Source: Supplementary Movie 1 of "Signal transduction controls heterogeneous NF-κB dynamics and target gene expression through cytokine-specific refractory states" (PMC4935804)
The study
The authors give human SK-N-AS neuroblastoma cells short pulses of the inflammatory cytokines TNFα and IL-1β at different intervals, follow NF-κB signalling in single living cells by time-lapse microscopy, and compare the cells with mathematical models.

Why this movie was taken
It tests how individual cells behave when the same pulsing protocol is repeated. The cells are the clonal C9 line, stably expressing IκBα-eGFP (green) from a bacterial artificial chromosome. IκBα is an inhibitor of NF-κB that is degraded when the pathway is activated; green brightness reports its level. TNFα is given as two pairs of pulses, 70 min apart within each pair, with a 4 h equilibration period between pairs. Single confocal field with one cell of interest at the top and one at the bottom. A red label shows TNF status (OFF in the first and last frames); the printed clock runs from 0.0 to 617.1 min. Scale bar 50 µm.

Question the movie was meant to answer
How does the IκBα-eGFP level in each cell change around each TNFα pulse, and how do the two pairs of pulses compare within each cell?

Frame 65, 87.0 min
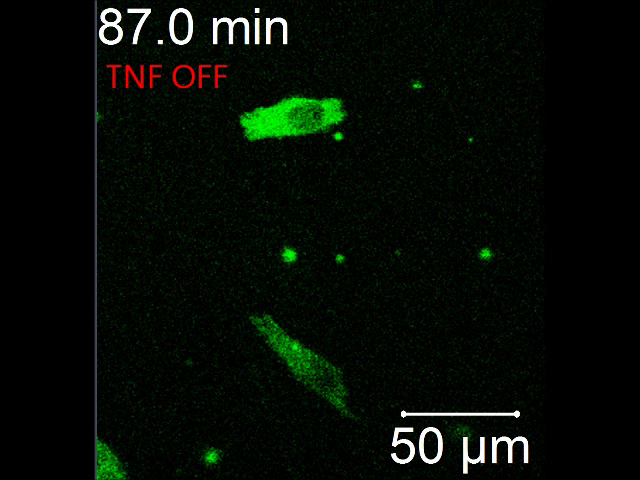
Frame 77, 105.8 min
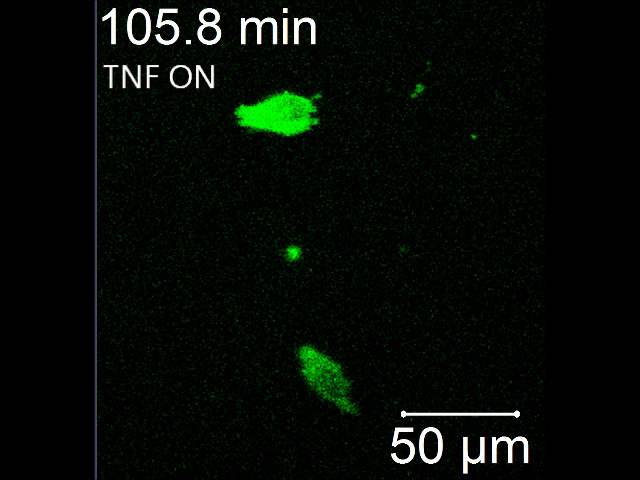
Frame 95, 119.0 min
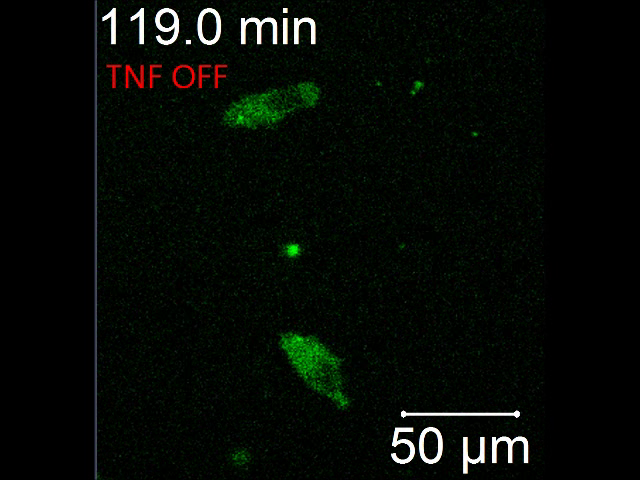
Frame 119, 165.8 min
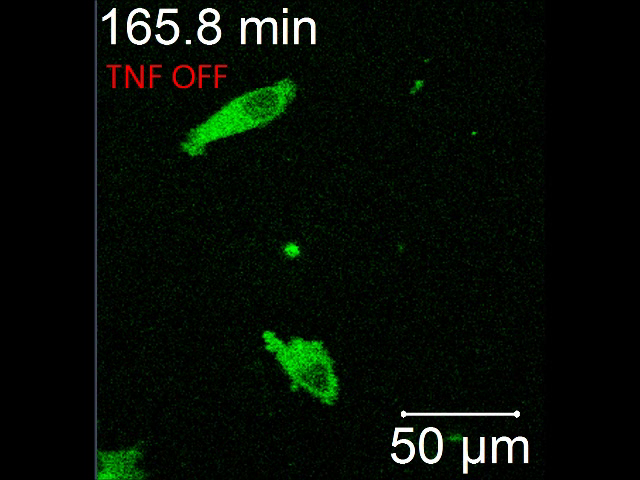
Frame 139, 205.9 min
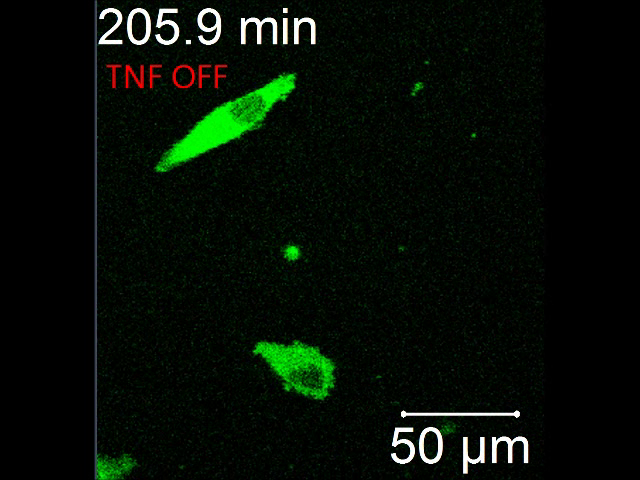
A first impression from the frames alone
The non-responding cell is also the one with an incompletely rebuilt inhibitor pool. Seen: at 98.7-105.8 and 398-420 min the upper cell is near saturation and then responds, while the lower cell holds a modest pool and does not. At 347.2 min, with a fuller pool, the lower cell does respond. Inference: failure may reflect the phase of the feedback cycle (little NF-κB-bound IκBα yet available for IKK-triggered loss, and ongoing synthesis) instead of, or as well as, an upstream IKK or receptor block. The same slow step could set both resynthesis and refractoriness. This reading is not developed in the notes.

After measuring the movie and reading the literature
Half-empty inhibitor store does not explain failed response
The one cell that ignores the second TNF pulse has rebuilt only about half of its inhibitor, but the same cell destroys a store only 10-25% larger when TNF comes after a long rest, so a small store alone does not explain its failure.

The question is whether the lower cell ignores the second TNF pulse because it has not rebuilt its inhibitor. The tests that would prove a cause (IKK readout, labelled p65, translation block, mock medium exchange) cannot be run on this movie, and it holds one responder and one non-responder. What follows is seen in those cells; mechanism is inferred.

The contrast is real. Before pulse 2 the upper cell has regained 78% of its starting IκBα and the lower cell 51%; around pulse 4 the lower cell holds 47%. The upper cell then loses most of its signal (2 of 2) and the lower cell does not (0 of 2).

The claim that the lower cell responds at 347.2 min because its pool is fuller is weak. The pool is larger on every measure, but only by 10-19% (integral), 10-15% (density) or 21-23% (relative to a fixed speck). Yet 87% of it disappears. So this cell can destroy nearly such a pool. What differs more is the time since the last pulse, about 4 h against about 65 min, and the synthesis state, so the comparison is not perfectly clean.

Full-strength degradation hidden by synthesis is excluded: with the measured synthesis, the pulse-3 rate would leave 70-111 units after 14 min, against 218-290 observed. A weak loss is not excluded. After 2 of 2 second pulses accumulation stops for about 20-25 min, then resumes. Medium exchange, shape and focus could also do this.

The source paper bears on the wider question. At 60 min its non-responders hold more IκBα than responders (about 50 against 38%, Supplementary Fig. 6), the reverse of the proposal, though the classes were sorted by gradient. At 70 min responders are slightly higher, with overlapping spread (Fig. 5d), and the representative responder is nearly fully rebuilt (Supplementary Fig. 29); these two lean the first reader's way. Against it, 95% of cells respond when the second pulse is IL-1β, so a partly rebuilt pool can be degraded, and A20 knockdown raises responders. Supplementary Fig. 21 states that in the model the refractory state is independent of IκBα.

My conclusion, at about 80%, is that the half-filled pool is mainly incidental and an upstream, TNF-specific refractory period explains the failure. Whether one slow step sets both resynthesis and refractoriness cannot be told from two cells; the 60-min data argue against it. The idea was already addressed by the authors. What is left is the brief pause, in one cell, untested.

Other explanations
1. Low pool itself prevents response (first reader). Against: same-cell comparison, 1 cell; order reversed at 60 min. For: the upper/lower contrast (n=2 cells), Supplementary Fig. 29, and Fig. 5d, about 70 v 64 at pulse 2 with overlapping s.d.. About 7%.
2. Full-strength degradation masked by synthesis. Against: rate test, 2 of 2 pulses. Under 3%.
3. Weak residual degradation masked by synthesis, on top of upstream refractoriness. For: speck-normalised slope falls from 0.212±0.007 to 0.050±0.031 per min after pulse 2, and from 0.205±0.021 to 0.008±0.022 after pulse 4 (2 of 2 second pulses, 1 cell), then resumes at 0.137±0.047 and 0.201±0.013; raw slopes agree (6.8 to 0.5; 6.5 to -1.1k/min). A loss of 0.03 per min, about a quarter of pulse 3, gives 264 and 242k at 14 min, close to observed. Against: the imaging gap and medium exchange coincide; cell shape changes; no mock exchange; synthesis may simply slow. About 35%, compatible with the best explanation.
4. Little NF-κB-bound IκBα at pulse 2. Not measured. Against: new inhibitor should bind free NF-κB first (established); IL-1β works at a similar time. About 5%.
5. TNF did not reach the cell. Against: upper cell in the same field responds 2 of 2; labelled TNF entered all cells at the second pulse. Under 2%.

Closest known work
Nearest, opened: PMC4935804 (source). Same movie, cells and pulses; names the refractory state and models it as independent of IκBα. Left over: the same-cell pool comparison (1 cell) and the pause in accumulation (2 of 2 pulses, 1 cell), neither stated there in the passages read.
PMC5572400 (passages opened): repeated TNF pulses in hepatocyte-derived cells, desensitisation tied to A20; population blots.
PMC4798970 (passages opened): GFP-p65 cells synchronise to periodic pulses 'with no memory'; no pool test seen.
PMC5177917 (opened for keywords, no match): single short TNF pulse.
Abstract only: PMC5783698, mode hopping under periodic TNF; PMC4608393, stimulus area sets the responding fraction; PMC7402004, A20 feedback models.
In seven searches no paper was found that uses IκBα recovery to predict the second response.

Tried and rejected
Pool size as sole cause: not supported by the same-cell comparison and Supplementary Fig. 6. Full masked degradation: rejected with measured rates (an earlier run in a check used lower synthesis rates, 4.9 and 4.5k/min, and is superseded). Mask artefact: none of note. Saturation: affects the upper cell only, and means its pool is underestimated. Speck jitter: single-frame dips such as frame 95 are not counted as responses. Nuclear against cytoplasmic signal, for free IκBα, was viewed but not quantified. Note: the paper calls a cell a responder if its gradient is not positive; the lower cell's gradient after pulse 4 is near zero (-1.1±1.1k/min raw), so its label rests on the absence of a fall and the later rise.

